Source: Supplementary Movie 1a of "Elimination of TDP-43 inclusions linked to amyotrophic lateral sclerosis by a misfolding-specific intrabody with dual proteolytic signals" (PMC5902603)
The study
TDP-43 is a mainly nuclear DNA/RNA-binding protein that is found misfolded in the cytoplasm in the motor neuron disease ALS. The authors make an antibody fragment that works inside cells (3B12A scFv), directed against misfolded TDP-43, and test it in cultured cells and in mouse embryonic brain.

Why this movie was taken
It belongs to a pair (1a and 1b) of live HEK293A cells expressing a GFP-tagged mutant TDP-43 (defective nuclear localising signal plus C173S/C175S), with or without the scFv carrying a chaperone-mediated autophagy signal (scFv-CMA). The file is not labelled with its condition; it is most likely the one without scFv-CMA. Green is GFP-TDP-43; blue is Hoechst 33342, which stains nuclei. Single panel, wide-field view of many cells, fluorescence microscope. Imaging began about 24 h after transfection, one frame every 30 min; the printed clock runs from 0:00 to 48:00 (hours:minutes). No scale bar is visible in the movie.

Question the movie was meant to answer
How do the amount and distribution of the GFP signal, and the population of Hoechst-stained nuclei, behave over 48 h?

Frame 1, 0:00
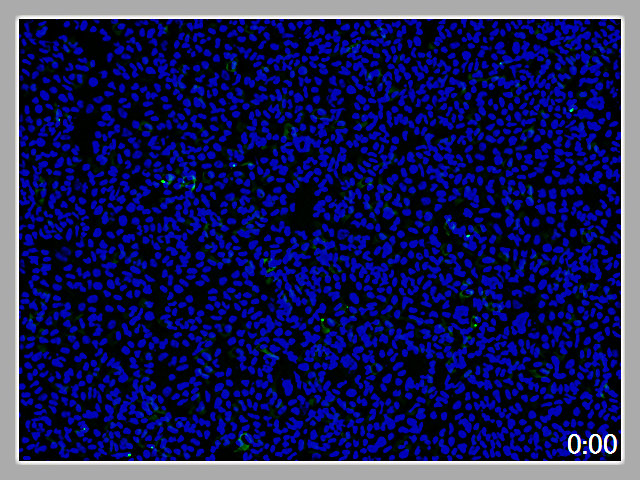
These HEK293A cells are handling a TDP-43 that cannot reach its normal workplace. TDP-43 normally shuttles but stays mostly nuclear, because importins recognise its localising signal, and there it binds RNA and regulates splicing. Here the defective signal strands newly made protein in the cytoplasm, while C173S/C175S, in the first RNA-recognition motif, favours misfolding and aggregation. Chaperones, the proteasome and autophagy oppose that build-up, so the GFP signal reports the balance between synthesis, dilution by division and clearance. The paired movies ask whether an scFv that steers misfolded TDP-43 to lysosomes through chaperone-mediated autophagy shifts this balance; this one is probably the comparison without it.

About 24 h after transfection, the cells form a dense, nearly confluent layer with a few gaps, and Hoechst marks transfected and untransfected nuclei alike. Only a scattered minority have detectable GFP-TDP-43, mostly dim, so expression is probably still early. In the clearer cells it forms a rim or crescent around a GFP-poor nucleus, as expected from failed import. A few cells also hold compact, intense spots beside the nucleus, probably early inclusions, although at this magnification some could be shrunken, dying cells. The layer shows no widespread nuclear condensation or loss.

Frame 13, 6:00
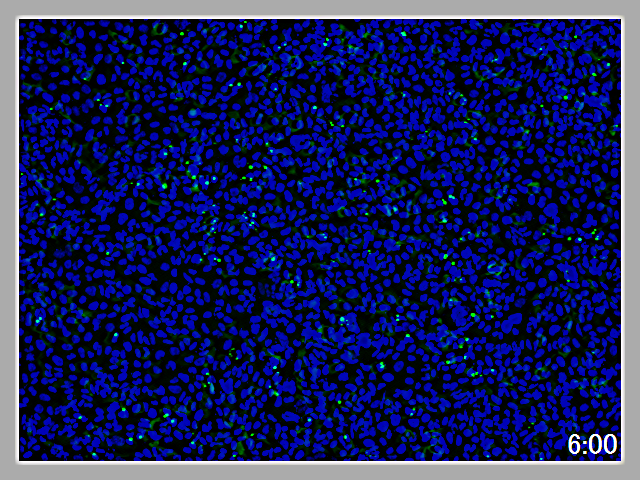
The expressing cells are now making mutant TDP-43 faster than they dilute or clear it, and more of it is condensing into compact cytoplasmic foci. Bright foci rise from a handful to many dozens across the layer, building gradually over the first two hours and more steeply from about three. More cells also show dim cytoplasmic rims, so new expression is still feeding the pool.

In one neighbourhood, diffuse rims at about four hours give way to clusters of several foci by six. This suggests that soluble protein crosses a concentration threshold and nucleates at several sites, helped by the destabilised RNA-recognition motif. At least one early focus appears to persist throughout, favouring stable inclusions over brief stress-granule-like assemblies, though GFP alone cannot show misfolding.

Meanwhile the layer stays healthy overall: Hoechst-stained nuclei remain dense and cells close the central gap by moving or dividing. With no matching wave of nuclear condensation, widespread death is unlikely to explain the foci.

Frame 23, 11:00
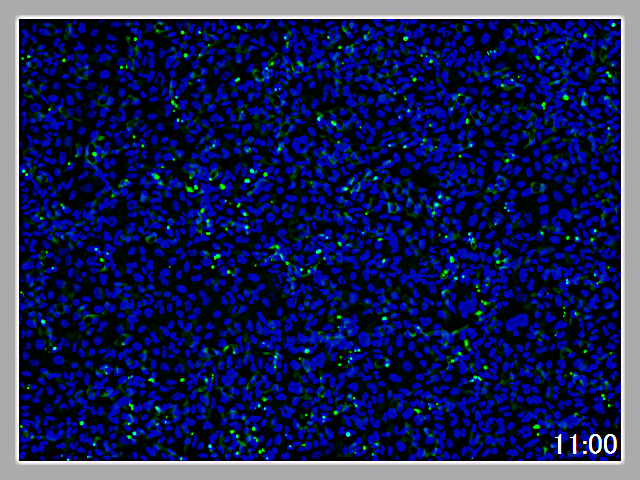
The cells keep loading cytoplasmic inclusions by two routes at once, seeding new foci and enlarging existing ones. GFP-TDP-43 foci across the layer rise by more than half between 6:00 and 11:00, and the area of intense GFP more than doubles, so many foci also become larger and brighter. In the neighbourhood where clusters of small foci had formed by six hours, fewer, larger spots stand out from about eight to eight and a half hours. That fits foci fusing or recruiting soluble protein, perhaps helped by dynein-driven transport towards an aggresome-like site, although cell movement between frames prevents tracking every focus. Dim cytoplasmic rims become more extensive too, so the diffuse pool is still growing and synthesis probably outpaces dilution and clearance.

The earlier gap closure was not lasting: a small central gap reopens around eight and a half hours and partly refills by eleven, while nuclei crowd into clumps nearby. HEK cells adhere weakly and pull together, so this is more likely rearrangement than death; Hoechst-stained nuclei remain abundant and keep their size.

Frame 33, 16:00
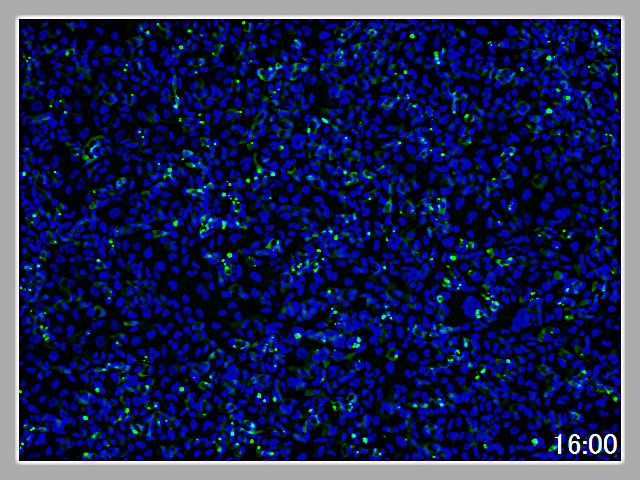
The expressing cells are still adding mutant TDP-43 to both cytoplasmic pools, soluble and condensed, though more slowly than before. More cells show GFP-TDP-43 rims and crescents, and many rims are brighter than at eleven hours, so inclusions are not emptying the diffuse pool; synthesis probably still exceeds dilution and clearance. The number of foci grows by less than a fifth over these five hours.

Condensation is out of step between cells. Near the centre, a patch with mostly diffuse rims acquires a cluster of foci by about 13:30 and keeps it to sixteen hours, whereas a nearby group of small foci becomes a few larger, closely packed spots. Seeding and enlargement therefore run in parallel, probably because transfected cells differ in plasmid dose and reach the nucleation threshold at different times.

The central gap widens again as nuclei crowd elsewhere. Hoechst-stained nuclei remain abundant without a wave of condensation, so contraction of the weakly attached layer is likelier than mass death, though local detachment cannot be excluded.

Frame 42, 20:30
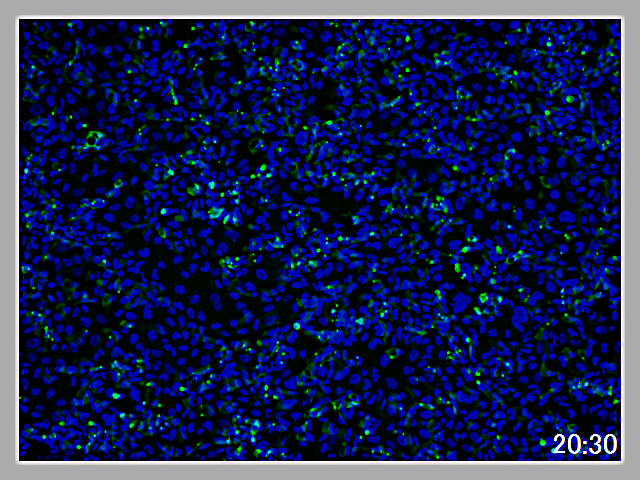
The expressing cells now seem to be consolidating their mutant TDP-43 rather than adding much to it. Foci remain abundant and rims persist, but neither rises as clearly as before, so synthesis may be coming closer to balance with dilution and clearance, perhaps as cells dilute or silence the transient plasmid.

Consolidation is uneven. Beside a clump of large nuclei, scattered small foci give way from about 19:00 to fewer, broader GFP-rich bodies. These could be merged inclusions or expressing cells that have rounded up under stress. Another nearby group keeps several separate foci throughout; close foci that do not merge over hours would fit gel-like or solid material better than freely fusing droplets.

The established gap stays open, and another opens near the centre at about 18:00 and persists. Nuclei stay plentiful without widespread condensation, so the layer is probably still contracting into clumps, although scattered death or detachment of expressing cells could be missed.

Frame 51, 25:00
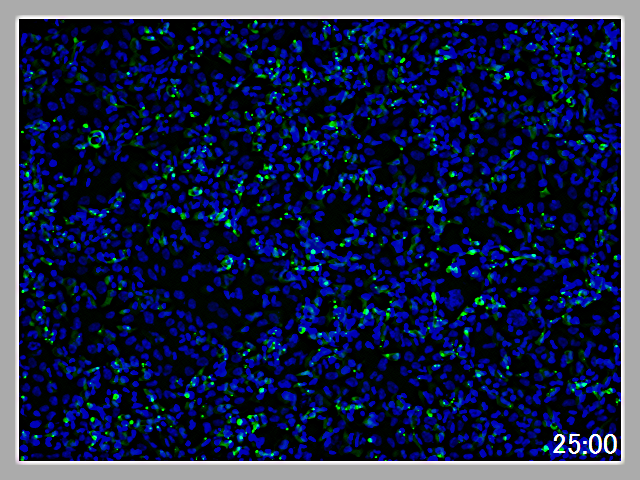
The expressing cells are holding their mutant TDP-43 load roughly steady while the nuclei around them begin to look smaller. Foci, intense bodies and dim rims show little net change from 20:30, which supports slower accumulation. This probably averages unlike cells, since small clustered foci still sit beside cells with one or two large bodies. One compact GFP-rich body near the centre stays recognisable throughout, so whether it is an inclusion or a rounded cell, it is not cleared within four and a half hours.

Some loaded cells still change shape. A long, thin, dimly GFP-filled process near one bright body becomes distinct by about 22:00 to 23:00 and is still traceable at 25:00. It could be a protrusion, or a tether left as a cell rounded; its filling suggests some TDP-43 is still diffuse.

The central gaps persist and widen while nuclei crowd around them. Separate nuclei lose roughly a tenth to a fifth of their projected area over this interval. Contraction would make nuclei taller and narrower, early chromatin condensation would also shrink them, and fading Hoechst could add to the effect. Most nuclei are displayed at full brightness, so condensation cannot be judged from how bright they look.

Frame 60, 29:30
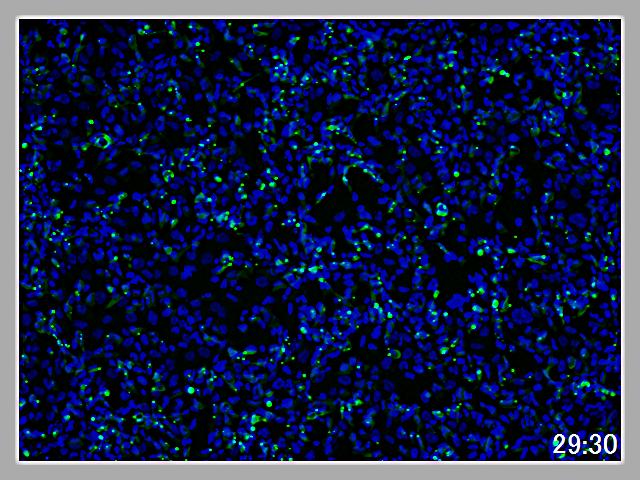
The cell layer is pulling into denser cords and clumps, while accumulation of condensed TDP-43 picks up again after the near-plateau. From 25:00 to 29:30 the number of GFP foci rises by about a sixth and the area of intense GFP by about a quarter; dim rims change little. Inclusions may be growing again, or expressing cells may be compacting and so concentrating the same GFP; intensity alone cannot separate these.

A central gap widens from about 27:00, and another to its right enlarges by 29:00. Expressing cells along the central gap are drawn into a curved, elongated border that lasts to 29:30, probably stretched by actomyosin tension between cells that grip each other better than the substrate. Those cells still carry bright foci, so visible inclusions do not promptly prevent attachment or spreading.

One expressing cell near this gap is angular, with GFP around a dark centre, from 26:00 to 29:00, then looks rounder and more compact at 29:30. It could be entering mitosis, losing adhesion or dying; one frame cannot decide. Nuclei shrink further and their number falls only slightly, so contraction remains the likeliest cause of the gaps, but some cell loss is harder to exclude.

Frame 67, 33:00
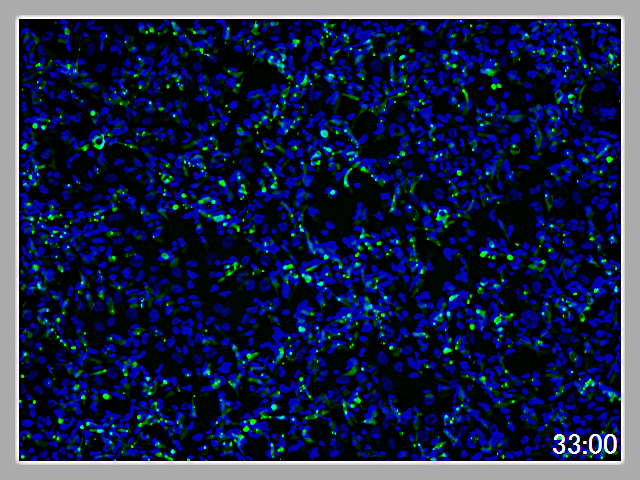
The cells keep pulling into cords around widening gaps while condensed TDP-43 rises: between 29:30 and 33:00 the area of intense GFP grows by over a third and foci by about a tenth. Enlarging inclusions and rounding of loaded cells probably both contribute.

Losing contact with neighbours does not commit an expressing cell to quick death. Beside the central gap, the cell that had rounded at 29:30 stays compact to about 30:30, then looks angular again from 31:00 to 33:00, still carrying intense GFP-TDP-43. That argues against its dying; no clear daughter pair appears, so a temporary loss of adhesion or tension is likelier than a completed division.

A second expressing cell does the opposite. Spindle-shaped near the gap edge at 29:30, it shortens by 30:30 and stays compact in the gap through 33:00, with GFP beside its nucleus. It is not quite alone: an unlabelled nucleus lies at its tip at 29:30 and presses against it afterwards. The cell has probably retracted after losing its neighbours' pull; early death is possible, but it has not visibly fragmented.

The curved border thins to a crescent yet holds. Nuclei in the field fall by about six per cent, too gradual for a synchronous wave of death but enough to suggest some loss or piling up in the cords.

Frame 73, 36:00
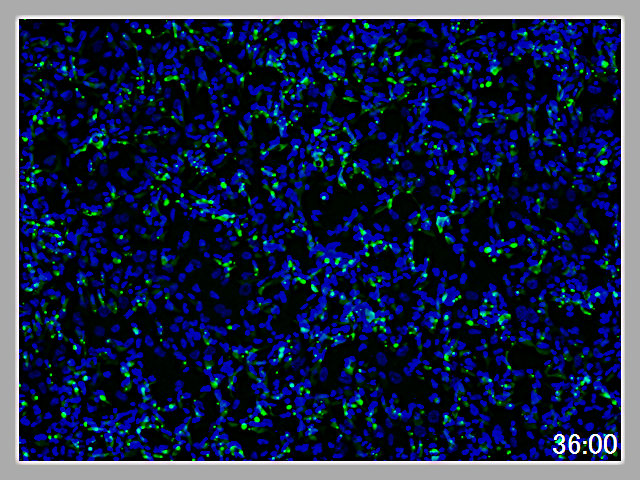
The cells keep contracting into cords around gaps, and condensed TDP-43 still rises: between 33:00 and 36:00 the area of intense GFP grows by about an eighth and foci by a few per cent, while dim rims hold steady.

The expressing cell in the central gap is not shrinking away. Its unlabelled companion nucleus moves off from about 34:00 to 34:30, which makes the pair look suddenly smaller, but the expressing cell keeps a compact, rounded, unfragmented nucleus of ordinary size. Its GFP changes more: the dim cytoplasmic part fades, leaving mainly one bright point by 36:00. The remaining soluble protein may have joined the inclusion, leaked out, or lain in a process that retracted. The cell has not re-spread, so it may be stressed, but nothing shows that it has died.

The expressing cells at the gap's border still bear tension. The crescent straightens, then shortens and looks more broken by 36:00, and a thin GFP-filled strand spans a neighbouring gap from about 34:30.

One cell to its right shows several foci around its nucleus until about 35:30, then appears angular and more evenly filled at 36:00. Clearance that abrupt is unlikely; shape change, overlap or focus are simpler explanations. Two large GFP-rich bodies nearby persist throughout, and the nuclear count falls slowly rather than collapsing.

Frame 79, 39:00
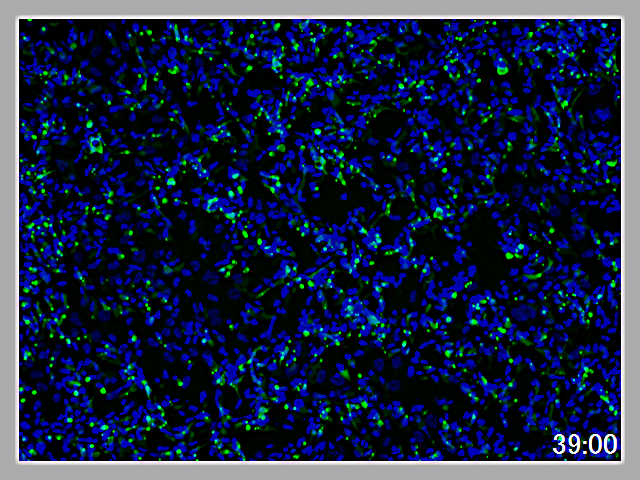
The expressing cell in the central gap remains attached: its bright GFP point can still be followed beside a compact nucleus from 37:30 to 39:00, now close to the gap's upper margin and next to other nuclei. The margin and the cell have come together, so loss of contact was reversible and its inclusion was neither cleared nor clearly lethal over these hours. One sideways step at about 37:30 makes its identity probable rather than certain.

Around the gap to its right, the cells keep shortening and pulling together. The opening grows taller and wider, especially from 37:30, and the paired GFP-rich bodies beside it move steadily away with the retreating margin. They stay bright as they travel, so the cells holding them are being displaced without clearing their load. The angular, evenly filled cell between the gaps compacts from about 37:30 and again shows intense GFP around a darker centre. This further weakens sudden clearance as the reason its foci faded at 36:00.

Foci barely increase in number, yet the area of intense GFP rises by about a sixth, so load is going mainly into larger or more compact bodies. Nuclei decline slightly and stay smaller than in the early layer; contraction plus scattered loss fits better than synchronous death.

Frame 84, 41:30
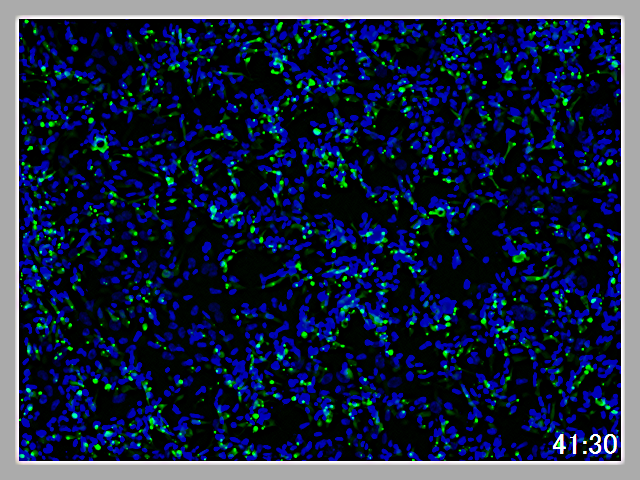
The cells' tension is now opening new ground: a fresh gap appears left of the central one by 40:00 and is clear by 40:30, as expressing cells draw into an arc around its left and lower sides. A thin, dimly GFP-filled strand running from this area toward the central clump is visible to 39:30 and inconspicuous by 40:00. Perhaps a process under load let go and the cells recoiled, though which came first cannot be resolved at half-hour intervals.

The gap to the right broadens toward the central clump and becomes irregular, with scattered nuclei left inside it. This suggests the cords are thinning and breaking, not just sliding back. The expressing cell between the gaps keeps a ring of GFP around a darker centre.

The far-left expressing cell, already ring-shaped for many hours, grows spikier by 41:30. Its dark centre is not simply a GFP-free nucleus: a bent Hoechst-stained nucleus curves around a round space that at times holds a small Hoechst-stained body. A crescent nucleus around a vacuole is the usual sign of a cell that has taken in a neighbour [PMC10907354], so this is probably a cell-in-cell pair, though a large vacuole or overlapping cells could look alike.

Foci and intense GFP show no net change in this interval, and nuclei fall by a few per cent. A brief dimming of GFP and Hoechst together around 40:00 is an imaging effect.

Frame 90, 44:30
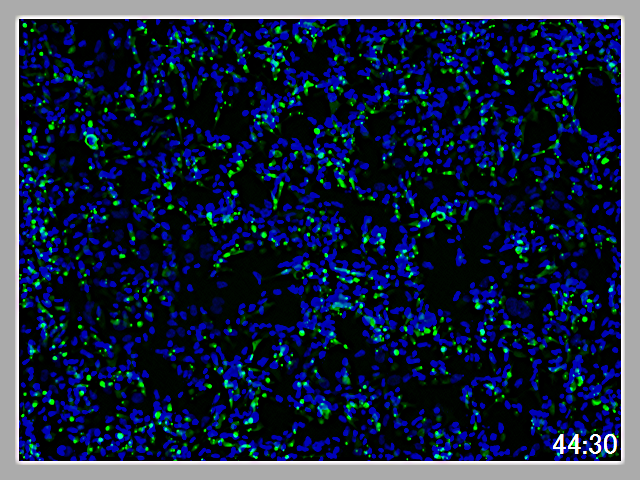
The cells' tension has moved from stretching the layer to breaking it in places. The arc of expressing cells under the left gap comes apart between 41:30 and 42:30: one part stays with the left border, while the other recoils toward the central clump as a tapered, GFP-filled cell pointing into the gap. The gap then spreads downward and leftward to 44:30, probably because that cord had been carrying load.

Near the right edge, a sharply bounded hole appears between 42:00 and 42:30, enlarges by 43:00 and then narrows. That abrupt opening suggests local tearing or a patch lifting off, though Hoechst cannot tell whether the cells retracted or left. The central gap also narrows by 44:30 as nuclei move in, so cells can still re-cover bare ground.

The far-left ring cell compacts, and from about 43:30 a round Hoechst-stained body fills its formerly dark centre, still ringed by GFP. If it is a cell-in-cell pair, the space around the inner cell has closed; otherwise the host's own nucleus has moved into the ring.

Intense GFP resumes its rise, by about an eighth, and foci increase slightly. Open ground grows to nearly a fifth of the field and nuclei fall by about three per cent, so local cell loss is likely but not synchronous.

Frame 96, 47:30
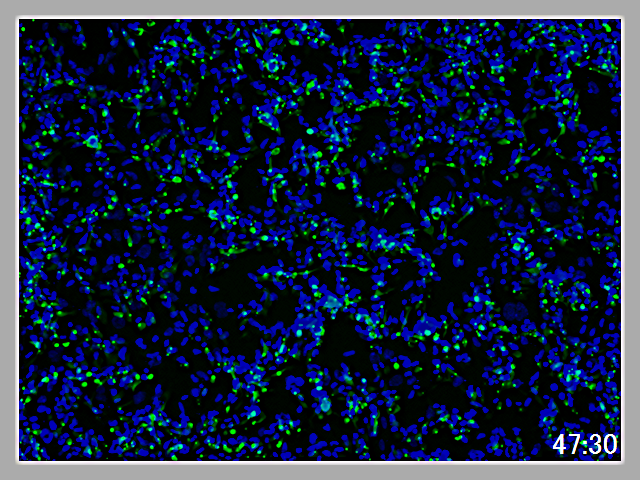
The cells are still remodelling under tension rather than dissolving as a layer. Beneath the central clump, a tapered GFP-filled cell spans part of a small gap until about 46:30, then is lost from view as the opening clears and deepens by 47:30. It may have been helping to brace that gap, but its release could equally be a consequence of the margins parting. Between the clump and the right gap, the cord bows outward into an arc by 46:30, leaving sparser ground behind it, while nuclei move into the right side of the left gap. Cells are therefore redistributing, with some bare ground re-covered as other ground opens.

The ring-shaped expressing cell above the right gap keeps GFP-TDP-43 around a darker centre throughout, so a heavy, long-held load has not visibly killed it. Foci hold their number while intense GFP expands by about a tenth, which points to fewer new foci and larger or more compact bodies. The dimmer moment at 47:00 affects GFP and Hoechst together and reverses by 47:30, so it is not clearance. The nuclear count stays near its late, reduced level and no wave of condensation can be read, though loss balanced by division remains possible.

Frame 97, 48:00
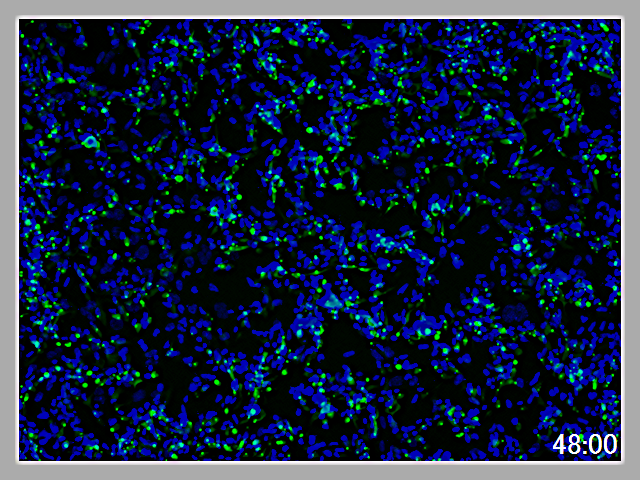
The system barely changes in this last half hour, and the cells finish, about 72 h after transfection, still carrying their mutant TDP-43. Bright foci, dim rims and the thin GFP-filled processes in the central cords all persist. The gap beneath the central clump stays open, its lone nucleus still inside, so the cords have not relaxed.

The ring cell above the right gap now shows a GFP crescent beside its nucleus instead of a full ring. Rotation, focus or overlap with a neighbour would explain that better than clearance or import within 30 minutes.

Over 48 h, the cells built up cytoplasmic TDP-43 quickly for about 16 hours, slowly until about 25, and then again: foci nearly doubled and intense GFP almost tripled between 16:00 and about 46:00, while the dim cytoplasmic pool levelled off from about 31:00. That fits supply outpacing turnover, with much of the later load held in large bodies, some probably rounded cells. The nuclear population declined as well: about a quarter fewer nuclei can be counted than at the start, separate nuclei look roughly a third smaller, and open ground reaches nearly a fifth of the field. Crowding in the cords hides some nuclei, but loss of cells is likely; its cause is not reported here.

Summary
HEK293A cells make a TDP-43 that cannot be imported efficiently and is prone to misfold, so its cytoplasmic load reflects synthesis against dilution and clearance. At 0:00 a minority of cells held dim rims around GFP-poor nuclei and a few foci. Foci multiplied about sevenfold by 6:00 and about thirteenfold by 16:00, while rims brightened and some clusters became fewer, larger bodies. Growth then slowed to about 25:00 and resumed: foci reached about 890 by 46:00, and the area of intense GFP roughly tripled between 16:00 and 48:00. The dim cytoplasmic pool levelled off from about 31:00, so the later rise lies mainly in compact bodies, some probably rounded cells.

Meanwhile the nearly confluent layer pulled into cords. Gaps were established by 20:30, broad by 33:00, and cords were breaking from 41:30 to 44:30. Separate nuclei lost about a third of their projected area, mostly between about 18:00 and 39:00, and the nuclear count fell by about a quarter.

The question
GFP increases throughout, in an early fast and a later slower phase, and moves from sparse rims to abundant cytoplasmic foci and larger bodies, without net clearance (0:00, 16:00, 33:00, 48:00).

The nuclear population falls from about 2,030 to 1,510 counted nuclei, open ground grows from about 2% to 19% of the field, and nuclei become smaller. The decline is gradual, not a synchronous wave. Crowded cords hide some nuclei, Hoechst is displayed at its ceiling so condensation cannot be read from brightness, and there is no death marker; contraction, detachment, death and division cannot be fully separated.

The paired movie 1b ends with about 350 foci, less than a tenth of the intense GFP area, little open ground (about 1%) and no fall in counted nuclei, although its nuclei also shrink slightly late on. That fits 1b being the scFv-CMA condition, slowing accumulation and preserving the layer rather than clearing GFP completely. But neither file names its condition, and 1b begins denser with fewer expressing cells, so lower expression and density could contribute. Replicates matched for transfection and a GFP-only control are needed.

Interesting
First, the layer retracts into load-bearing cords, with expressing cells stretched along gap margins. Mutant TDP-43 might weaken adhesion; overcrowding or light toxicity are alternatives. Under the same stain and frame interval, 1b stays nearly intact, which weakens Hoechst or light alone as the cause if exposures matched. I am confident of the retraction, less so of its cause. Compare untransfected and GFP-only wells at equal density, and add a myosin inhibitor.

Second, the far-left ring cell, distinct from about 20:30 to 48:00, has a bent nucleus around a dark, round space that sometimes holds a Hoechst-stained body. A crescent host nucleus around a vacuole marks entosis, in which one cell enters another [PMC10907354]; loosening and contraction of the layer could favour it. Confidence is moderate to low, because overlap or a plain vacuole could look similar. A membrane marker, confocal sections and a lysosome stain would test it.

Third, heavily loaded cells can persist. The expressing cell left in the central gap by 30:30 lost its dim GFP but kept one bright point beside a compact nucleus and was probably still at the gap's margin after 40:00. Tolerance may depend on dose or on soluble versus condensed protein. Confidence is moderate. Track single cells with a death dye and use FRAP on their foci.

